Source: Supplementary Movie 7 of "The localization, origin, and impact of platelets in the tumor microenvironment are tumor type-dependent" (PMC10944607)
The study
The authors compare two mouse tumors, B16F1 melanoma and AT-3 mammary tumors, and ask where platelets are found in them and what platelets do there. Methods include live imaging, tissue staining and platelet depletion.

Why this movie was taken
It is part of the live imaging of platelets in the tumor circulation. A wild-type mouse had B16F1 cells injected under the dorsal skin; a dorsal skinfold chamber was implanted 5 to 7 days later for intravital microscopy. Fluorescent antibodies were given intravenously: GPIX (red) marks platelets, Gr-1 (green) is used to mark neutrophils. There is no separate vessel-wall or plasma label. Single panel, 400 frames, about 0.05 s apart, printed clock 0 to 19.95 s. Scale bar 20 µm.

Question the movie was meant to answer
How do platelets behave in the vessels of this tumor, and where are they relative to Gr-1-positive cells?

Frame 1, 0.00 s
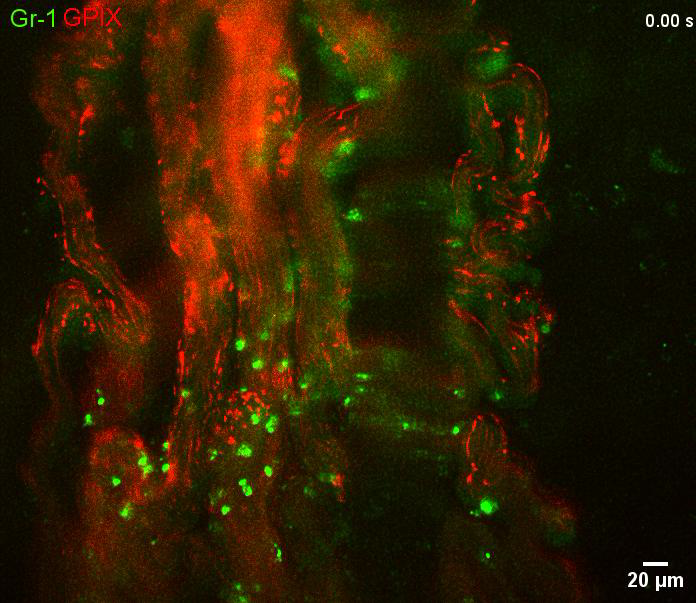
This is the blood circulation of a living melanoma, where platelets and leukocytes pass through vessels the tumor has induced or taken over. Anti-GPIX binds the GPIb-IX-V complex on resting and activated platelets alike, so it reports where platelets are, not whether they are activated. Gr-1 antibody marks neutrophils, though it can also bind Ly6C on some monocytes. In healthy vessels most platelets flow past without sticking; tumor vessels are often tortuous, leaky and unevenly perfused, which could favor platelet arrest. The movie tests whether platelets here flow, adhere or aggregate, and whether they do so beside Gr-1-positive cells.

With no wall or plasma label, the platelets themselves outline the vessels: broad, roughly parallel channels flanked by narrow, coiled loops. Many platelets appear as thin streaks aligned with these paths, probably because they moved during the exposure, so much of the network seems perfused. The intense, unresolved GPIX signal in the widest channel could be dense fast flow, out-of-focus platelets or a large aggregate. Compact patches along its margins are candidates for adherent platelets. Gr-1-positive cells are mostly round and unsmeared, suggesting slow movement or arrest, and they gather in the lower part of the central channels, some next to platelet clusters. Later frames must show which cells stay put.

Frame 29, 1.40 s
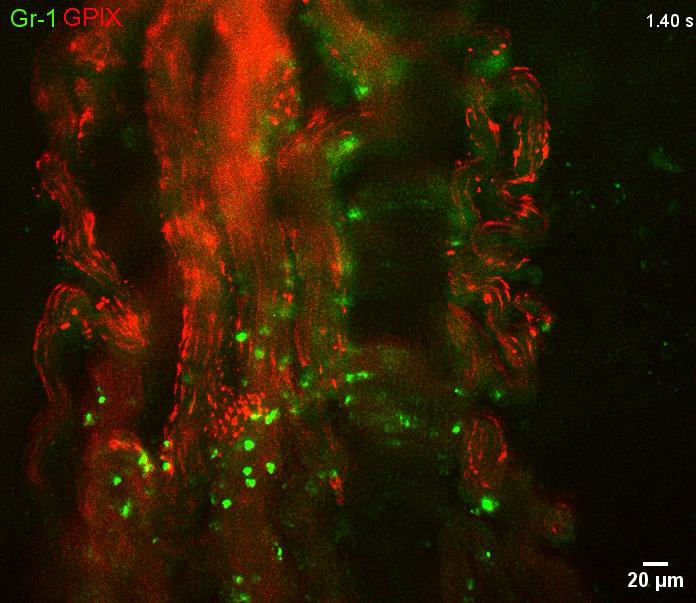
Platelets keep flowing through most of this tumor network, while some Gr-1-positive cells travel far more slowly along it. Platelet streaks in the coiled loops and parallel channels are replaced between samples, confirming perfusion. The dense patch in the left central channel keeps changing shape and intensity, which fits passing platelet-rich blood better than a stable thrombus, though loose, transient aggregates remain possible. About twenty compact GPIX-positive deposits hold position, most of them in the coiled right-hand loops and a few in the upper left-hand vessel, so small-scale platelet adhesion is probably widespread here.

Several Gr-1-positive cells in the lower central channels shift roughly 4–9 µm toward the wide trunk in 1.4 s, about 3–6 µm/s, while neighbors in the left-hand vessels barely move, arguing against tissue drift. This speed suggests rolling, which in other venules depends on selectins; the stationary cells are probably firmly adherent or already outside the vessel. One deposit, right of the lower central channels, overlaps the edge of a Gr-1-positive cell, so contact is possible there.

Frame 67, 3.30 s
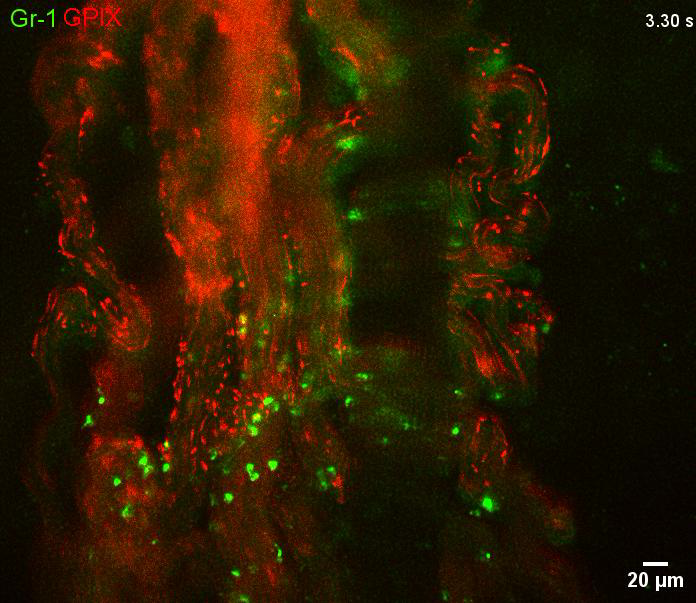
Platelet flow through the tumor network slows in places rather than stopping. In the left-hand loop, platelets are short dots or dashes from about 3.0 s, and those in the upper right-hand coils shorten between 3.00 and 3.30 s, while platelets in the lower right-hand loop stay streaked. Anesthetized mouse hearts beat about 200–400 times a minute (PMC8222234), so a slowing that is local and lasts longer than one beat more likely reflects shifting resistance between branches. The whole tissue also rocks by 1–2 µm nearly twice a second, probably with breathing, which can add brief flicker. The dense platelet patch loosens around 3.00 s and fills again at the same site, which argues further against a fixed thrombus. The small deposits still hold.

Gr-1-positive cells keep creeping at uneven speeds. One in the central channel advances about 14 µm (7–8 µm/s) toward the trunk, others in the lower cluster move more slowly, and those in the left-hand vessels stay put. This fits a mixture of rolling and firm adhesion. At 3.30 s GPIX overlaps the advancing cell and one just behind it, but was nearly absent 0.3 s earlier, so passing platelets could explain it. A better contact candidate is the GPIX deposit right of the lower central cluster, whose edge still touches a Gr-1-positive cell.

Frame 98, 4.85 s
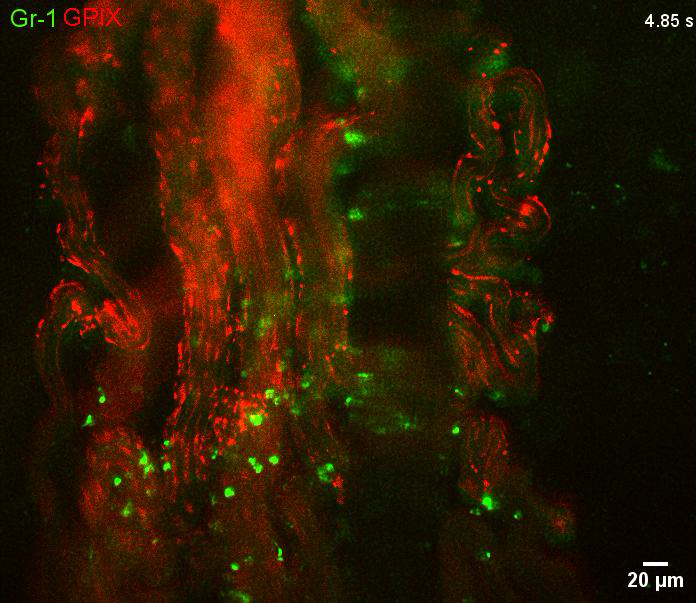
Platelets in the left-hand loop regain their usual streaks by about 4.0 s, so the slowing there lasted roughly a second. The dense GPIX patch in the left central channel re-forms several times, then resolves into parallel tracks, best explained by passing platelet-rich blood. Where the lower channels meet, platelets stay short and dotted while those nearer the trunk streak. Those at the edge of this pocket advance toward the trunk at only about 30–50 µm/s, and many beside the Gr-1-positive cells stay nearly in place for a second or so. Low shear there could help Gr-1-positive cells gather, though weak attachments could also slow the platelets.

Some of those cells creep 4–5 µm toward the trunk (about 3 µm/s), while cells in the left-hand vessels hold, again fitting rolling alongside firm arrest. The GPIX overlap on the advancing central cell vanishes within 0.25 s and only flickers back, supporting passing platelets over binding. The GPIX deposit right of the lower cluster still touches its Gr-1-positive neighbor, although that cell edges about 2 µm toward the trunk, so contact remains possible but loose.

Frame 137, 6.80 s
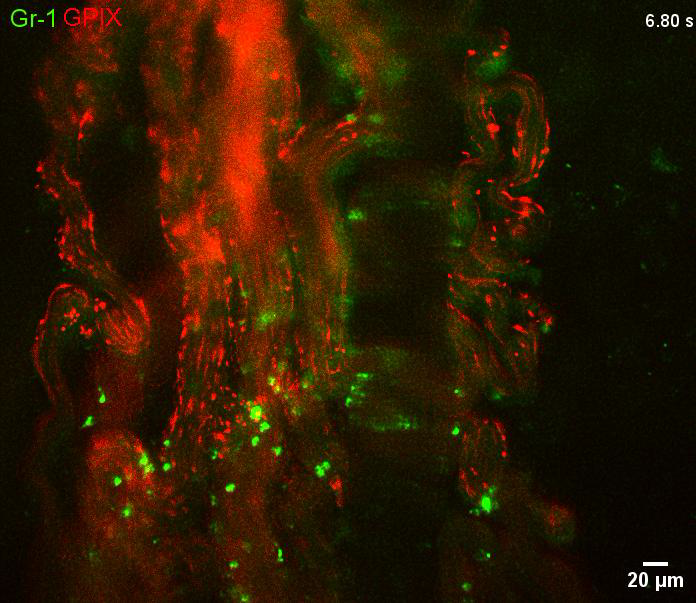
Platelet flow keeps changing unevenly between branches: around 5.2–5.5 s, platelets shorten in the lower right-hand loop while they lengthen in the upper right-hand coils. The dense GPIX patch in the left central channel repeatedly breaks up and re-forms with a new outline, as expected if platelet-rich blood is passing through. Round platelets persist inside the left-hand loop's bend beside streaked paths, so that bend probably holds slow or adherent platelets; the small upstream deposits also remain.

In the lower cluster, the bright Gr-1-positive cell advances about 6 µm (3 µm/s), while cells behind it move faster and close the gap. Uneven adhesion or local shear could cause this bunching, with no need for platelet bridging. Left-hand cells stay arrested. Below the right-hand loop, another Gr-1-positive cell creeps up to an arrested one and presses against it by about 5.8 s.

Beside the lower cluster, the persistent GPIX deposit holds while its Gr-1-positive neighbor moves about 4 µm toward the trunk, opening a gap of 4–5 µm. The contact has therefore ended, which favors platelets anchored to the wall over firm platelet–leukocyte binding.

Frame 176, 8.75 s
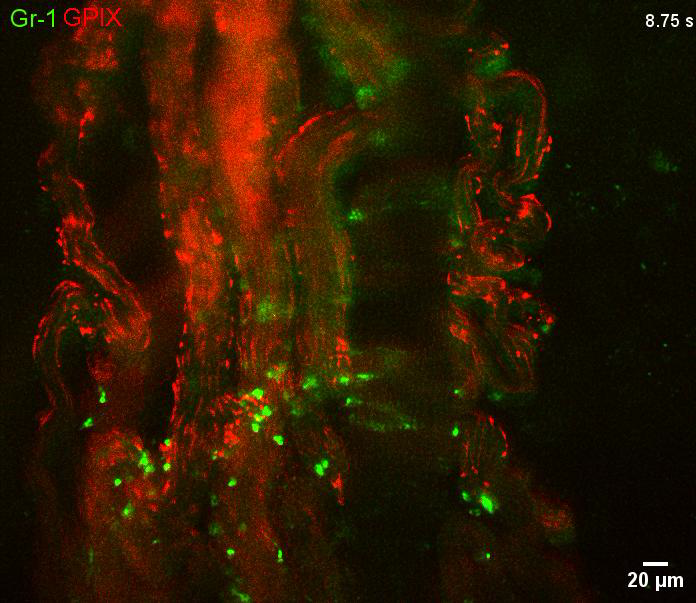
Gr-1-positive cells in the lower central channels keep rolling toward the trunk as a loose group. Several advance about 8–15 µm (4–8 µm/s), and another farther down the channel also climbs, while left-hand neighbors hold position. Below the right-hand loop, two smaller Gr-1-positive cells move off from the arrested one: the first climbs into the loop and blurs from focus by about 8.4 s, and the second turns along the loop's outer side and stops by about 8.0 s. Arrest of one cell there does not block others from passing, and a new arrest follows within micrometers.

Platelets in the main channels move much faster than these leukocytes. Dashes along the left central channel's edge are repeatedly replaced, which fits margination, where red cells push platelets toward the wall, better than a fixed coating. Platelets crowd beside the rolling cluster at 8.75 s; many linger for a second or so before the pattern turns over, so slow flow or brief attachment is possible but binding is not shown. Round platelets in the left-hand bend also rearrange, favoring slow flow over firm adhesion there.

The GPIX deposit near the lower cluster stays fixed, with a gap of about 6 µm now separating it from its former Gr-1-positive neighbor.

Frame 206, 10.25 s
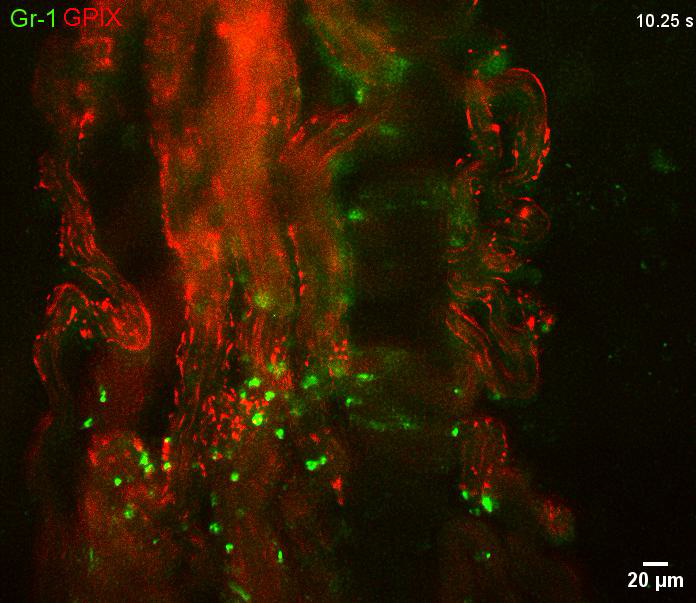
Gr-1-positive cells keep rolling at unequal speeds, while platelets beside them pass or linger as separate cells. In the lower central cluster, two leading cells advance about 10–12 µm (7–8 µm/s) toward the trunk, while two behind cover 5–6 µm, so the group is spreading out, as expected if each cell rolls independently. Most left-hand cells remain arrested.

Next to the cluster, platelets remain discrete dots, many lasting about a second before they rearrange. This favors locally slow flow or brief attachments over a consolidating thrombus. In the left-hand bend and upper right-hand coils, short dashes give way to longer streaks by 10.25 s, a local acceleration. The dense patch in the left central channel fades by about a fifth near 10.2 s, as expected if platelet-poor blood replaces platelet-rich blood, and no plug is left behind.

The GPIX deposit right of the cluster stays fixed while the nearby Gr-1-positive pair changes arrangement and moves toward the trunk. The gap between them widens to about 14 µm, so the deposit is held by something other than these cells, probably the vessel wall.

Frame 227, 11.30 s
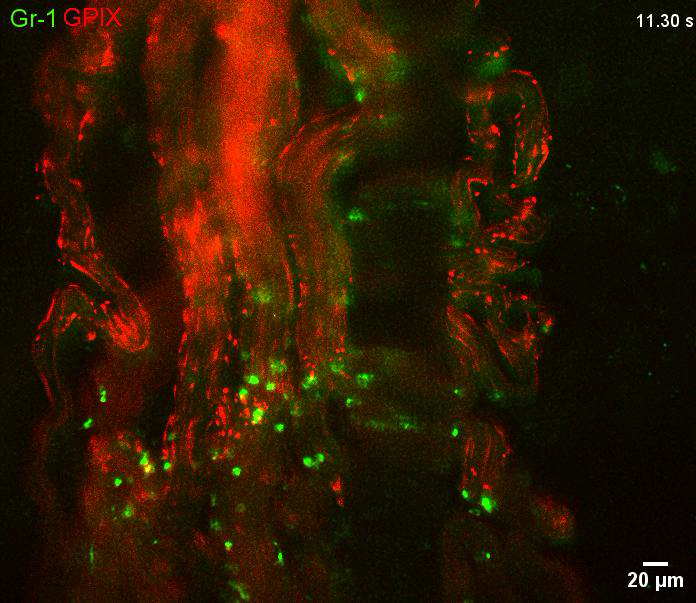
Platelet flow now differs between neighboring branches. At 11.30 s, long smooth GPIX streaks curve along the side branch that joins the right central channel, while platelets in the upper right-hand coils remain short dots and dashes. Shifting resistance between branches could produce this contrast. The dense GPIX patch keeps changing outline, still consistent with passing platelet-rich blood.

Gr-1-positive cells keep rolling unevenly. One in the lower central cluster advances about 8 µm toward the trunk, another 5–6 µm, while its brightest neighbor moves only about 2 µm and may be adhering more firmly. A cell that had been arrested between the left-hand vessels and the left central channel now lets go and creeps about 4 µm (3 µm/s) toward the trunk, so its arrest was reversible; its neighbors hold. The crowd of single platelets beside the central cells thins, so no stable aggregate forms there. The Gr-1-positive pair to the right creeps about 4 µm while the nearby GPIX deposit stays put, supporting independent adhesion.

In the left-hand vessel, GPIX overlaps an arrested Gr-1-positive cell from about 10.95 s and still does at 11.30 s: possible contact, but too brief to exclude passing platelets.

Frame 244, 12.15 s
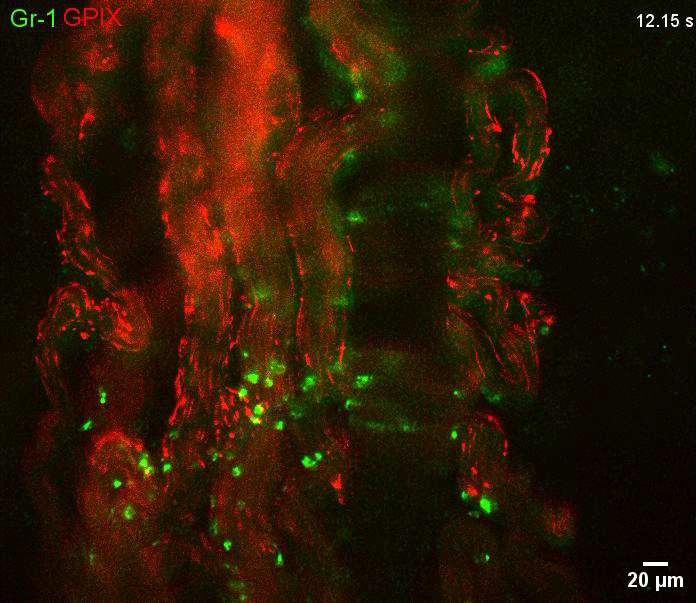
Platelet flow swings in opposite directions in separate branches. In the left-hand loop, the long GPIX streaks of 11.30 s give way to short dashes and dots by 12.15 s, so flow there slows, while platelets in the upper right-hand coils lengthen from dots into streaks. Swings that oppose each other and last several tenths of a second strengthen the case for locally shifting resistance, perhaps as leukocytes or red cells crowd one branch.

Gr-1-positive cells in the lower central cluster slow without stopping: most advance 1–4 µm, a typical 2–3 µm/s compared with about 4 µm/s just before, and the pair to their right nearly holds. Rolling is evidently uneven, perhaps because bonds to the endothelium hold longer or local shear falls. The cell released from the left-hand group keeps creeping at about 4 µm/s.

Single platelets still crowd this cluster and rearrange. GPIX overlap on the arrested left-hand cell ends by about 11.50 s and is weak at 12.15 s, having lasted roughly half a second, which favors passing or brief contacts over stable binding. A compact GPIX body at the left central channel's margin appears around 12.00 s and is gone by 12.15 s, probably a small moving aggregate or several overlapping platelets.

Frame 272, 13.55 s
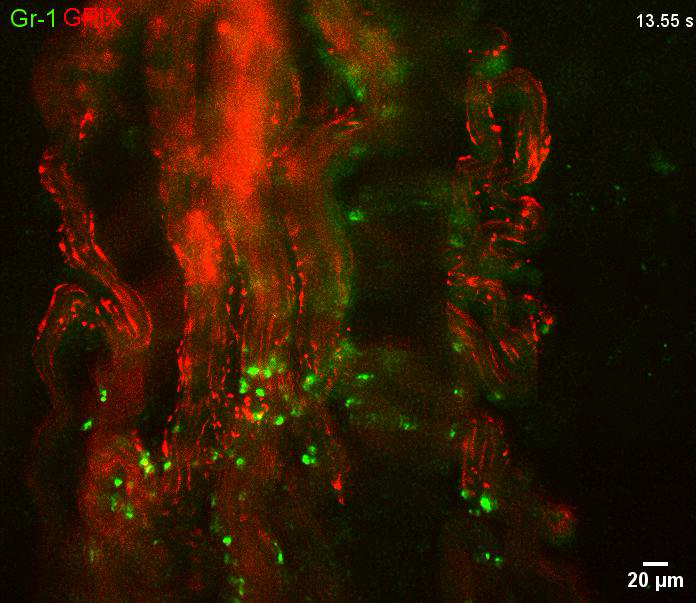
Flow recovers in the left-hand loop, and rolling quickens again. Platelets there lengthen from dots and dashes into smooth streaks around the bend, clearest near 12.5–12.9 s, and fewer round platelets remain, which supports slow flow over firm adhesion.

Several Gr-1-positive cells in the central cluster advance about 5–7 µm toward the trunk (4–5 µm/s), but one overlapped by GPIX barely moves. GPIX on that stalled cell is strong near 12.1 s, nearly gone around 12.5 s and partly back by 13.55 s, so repeated brief contact is possible, though platelets at another depth could also explain it. Overlap on the arrested left-hand cell only flickers. The cell released from that side creeps on by 4–5 µm. Most platelets crowding the cluster rearrange and thin out.

The dense GPIX patch condenses again by 12.85 s and stays compact through 13.55 s while its outline changes. Its recurrence at one site may mean that a platelet-rich stream enters or crosses the focal plane there; a loose aggregate remains possible.

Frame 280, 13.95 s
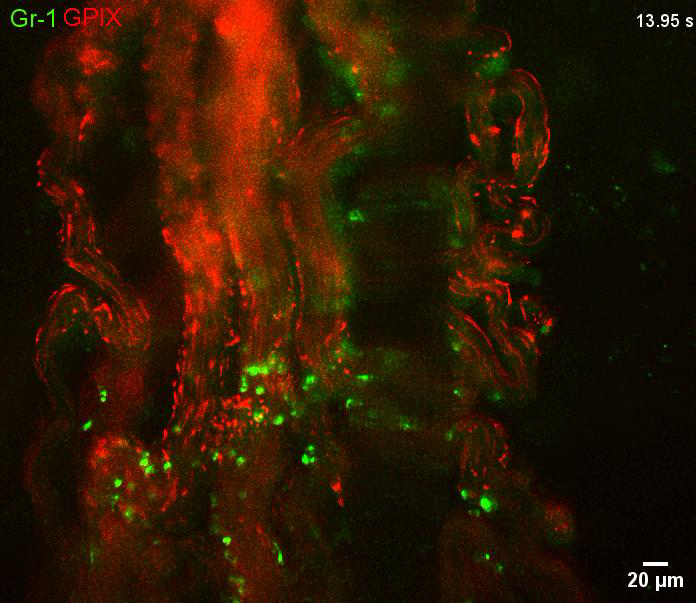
Platelet-rich blood is still passing through the left central channel. The dense GPIX patch that was compact at 13.55 s loosens into streaks within about 0.15 s, then gathers again at the same site with a ragged outline by 13.95 s. Such rapid turnover weakens the aggregate reading further and fits a stream that varies in platelet content or crosses the focal plane here.

Downstream differences in flow persist: smooth streaks run through the lower right-hand loop, while platelets beside the lower central Gr-1-positive cluster are mostly separate dots that crowd in and rearrange. They are probably slow there, with no consolidating clot visible.

Several Gr-1-positive cells shift at most 2–3 µm, compatible with continued rolling but near the limit of what 0.4 s can show; the left-hand cells hold. GPIX overlap on an arrested left-hand cell fades, favoring passing platelets or brief contact, whereas the nearly stationary central cell still has GPIX beside it. The separate deposit to the right remains fixed.

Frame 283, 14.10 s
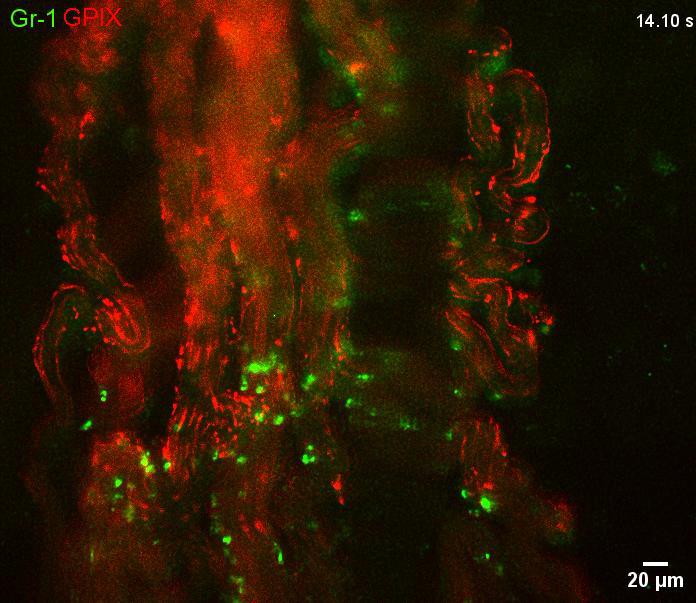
Platelet content in the dense region of the left central channel drops within 0.15 s, as expected of flowing blood rather than a thrombus. The GPIX patch is still compact at 14.00 s, then dims by about 15% and breaks into fragments by 14.10 s, while the channel just below it brightens by more than a quarter. Another platelet-rich stretch of blood is probably arriving from below, because platelets in this channel move toward the trunk. The trunk itself does not brighten at the same moment.

Below it, flow is uneven over short distances. Platelets at the lower left of the junction form parallel dashes about 15 µm long, while those among the Gr-1-positive cells remain mostly dots. If each dash spans most of a 0.05 s frame, these platelets travel at roughly 0.3 mm/s, far faster than the rolling leukocytes. The dots probably mark slower flow beside the cluster.

Gr-1-positive cells show no clear displacement, which at rolling speeds is expected over so short a time. GPIX flickers back onto an arrested left-hand cell, again favoring intermittent contact or passing platelets over stable binding. The separate right-hand deposit stays fixed.

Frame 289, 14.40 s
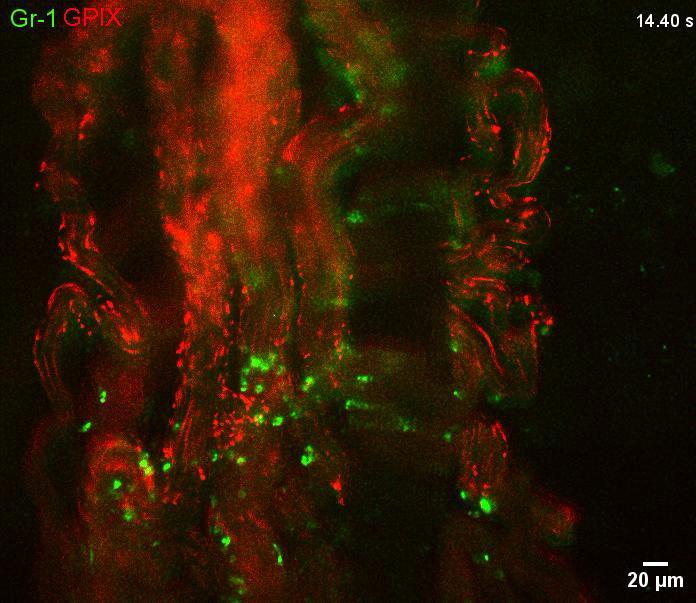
Platelets in neighboring branches speed up while those among the Gr-1-positive cells stay slow. At the lower left junction, the parallel dashes of 14.10 s become longer, fainter streaks by 14.40 s. Platelets also draw out into arcs in the lower left vessel and into long streaks upstream of the left-hand loop. Platelets beside the central cluster remain separate dots that rearrange, so low shear there appears local.

Platelet-rich blood also appears where the side branch meets the right central channel, first as a short dense body at 14.15 s that moves outward along the branch, then as curved streaks by 14.30–14.40 s. The dense patch in the left central channel refills by 14.25 s, just after the bright stretch below it at 14.10 s, and changes outline again, as a varying stream moving toward the trunk would.

Gr-1-positive cells shift at most 2–3 µm, and the right-hand GPIX deposit stays fixed, so this acceleration neither visibly releases leukocytes nor dislodges that deposit.

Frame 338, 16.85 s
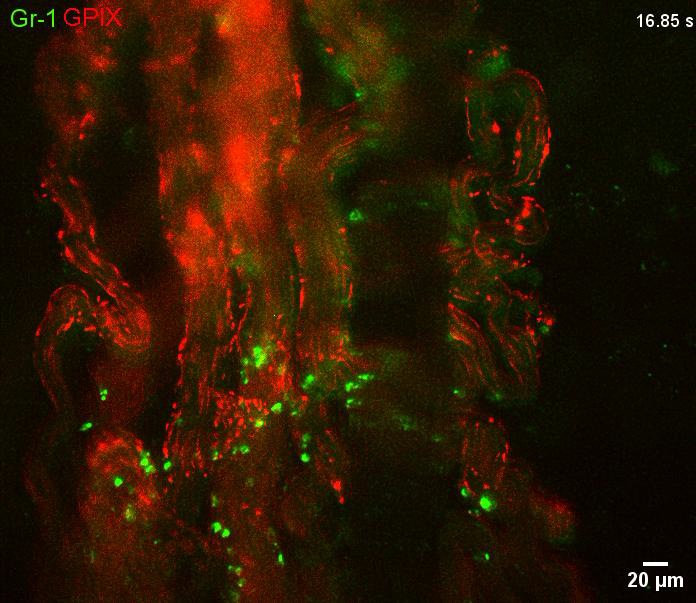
Over this longer interval, rolling shows clearly again, so the lack of displacement in the last few notes mainly reflected their short spacing. Several Gr-1-positive cells in and below the central cluster advance about 8–11 µm toward the trunk (roughly 4 µm/s), and another rolls outward along the side branch. Most cells in the left-hand vessels and the bright one in the lower right-hand loop hold, while the cell released earlier from the left-hand side creeps on by about 4 µm. The pair right of the cluster separates as its leading cell moves ahead by about 8–10 µm and the other nearly stays, so the two are evidently not firmly joined. The GPIX deposit nearby remains fixed, again favoring independent adhesion.

Platelets among the rolling cells remain single dots. Around 15–16 s many gather beside one stalled Gr-1-positive cell, staying for a second or more and drifting only a micrometer or two per second; this could be near-stagnant flow or weak attachment, but they do not consolidate. In the upper right-hand coils, platelets shorten near 15.20 s, streak at 16.05 s, slow again and recover by 16.85 s. The dense patch in the left central channel shrinks, swells into a rounded body at 16.45 s and loosens by 16.85 s, still best explained by a varying stream of platelet-rich blood.

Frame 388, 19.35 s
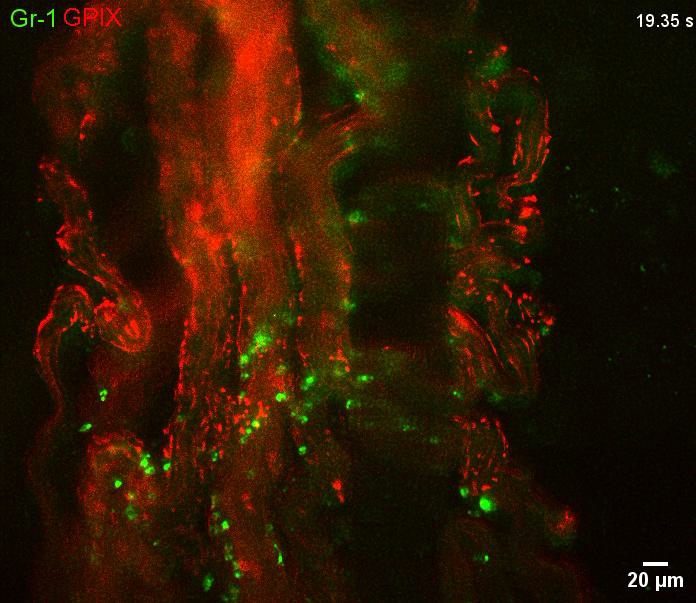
Gr-1-positive cells continue to roll toward the trunk while platelets stream past them. Several in and above the lower central cluster advance about 7–12 µm over 2.5 s (3–5 µm/s), and the foremost group blurs as it climbs, probably leaving the focal plane. In a curved vessel left of the lower central channel, another cell enters at about 19.25 s and covers some 10 µm per frame, roughly 0.2 mm/s, so it is carried freely in the blood. Sustained rolling into a wider vessel suggests that these channels are converging venules, the usual site of selectin-mediated rolling. Most cells in the left-hand vessels and below the right-hand loop still hold.

In the left-hand loop, platelets shorten to dots near 17.70 s and lengthen again by 19.35 s. The dense GPIX patch tightens at 18.95 s, then breaks up by 19.35 s, again behaving as a stream rather than a thrombus. GPIX overlaps arrested left-hand cells briefly around 17.5–18.0 s and clears, favoring transient encounters. The small deposits persist, mostly in the coiled right-hand loops and away from Gr-1-positive cells, but a few lie within a few micrometers of arrested ones, so lasting contact cannot be excluded there.

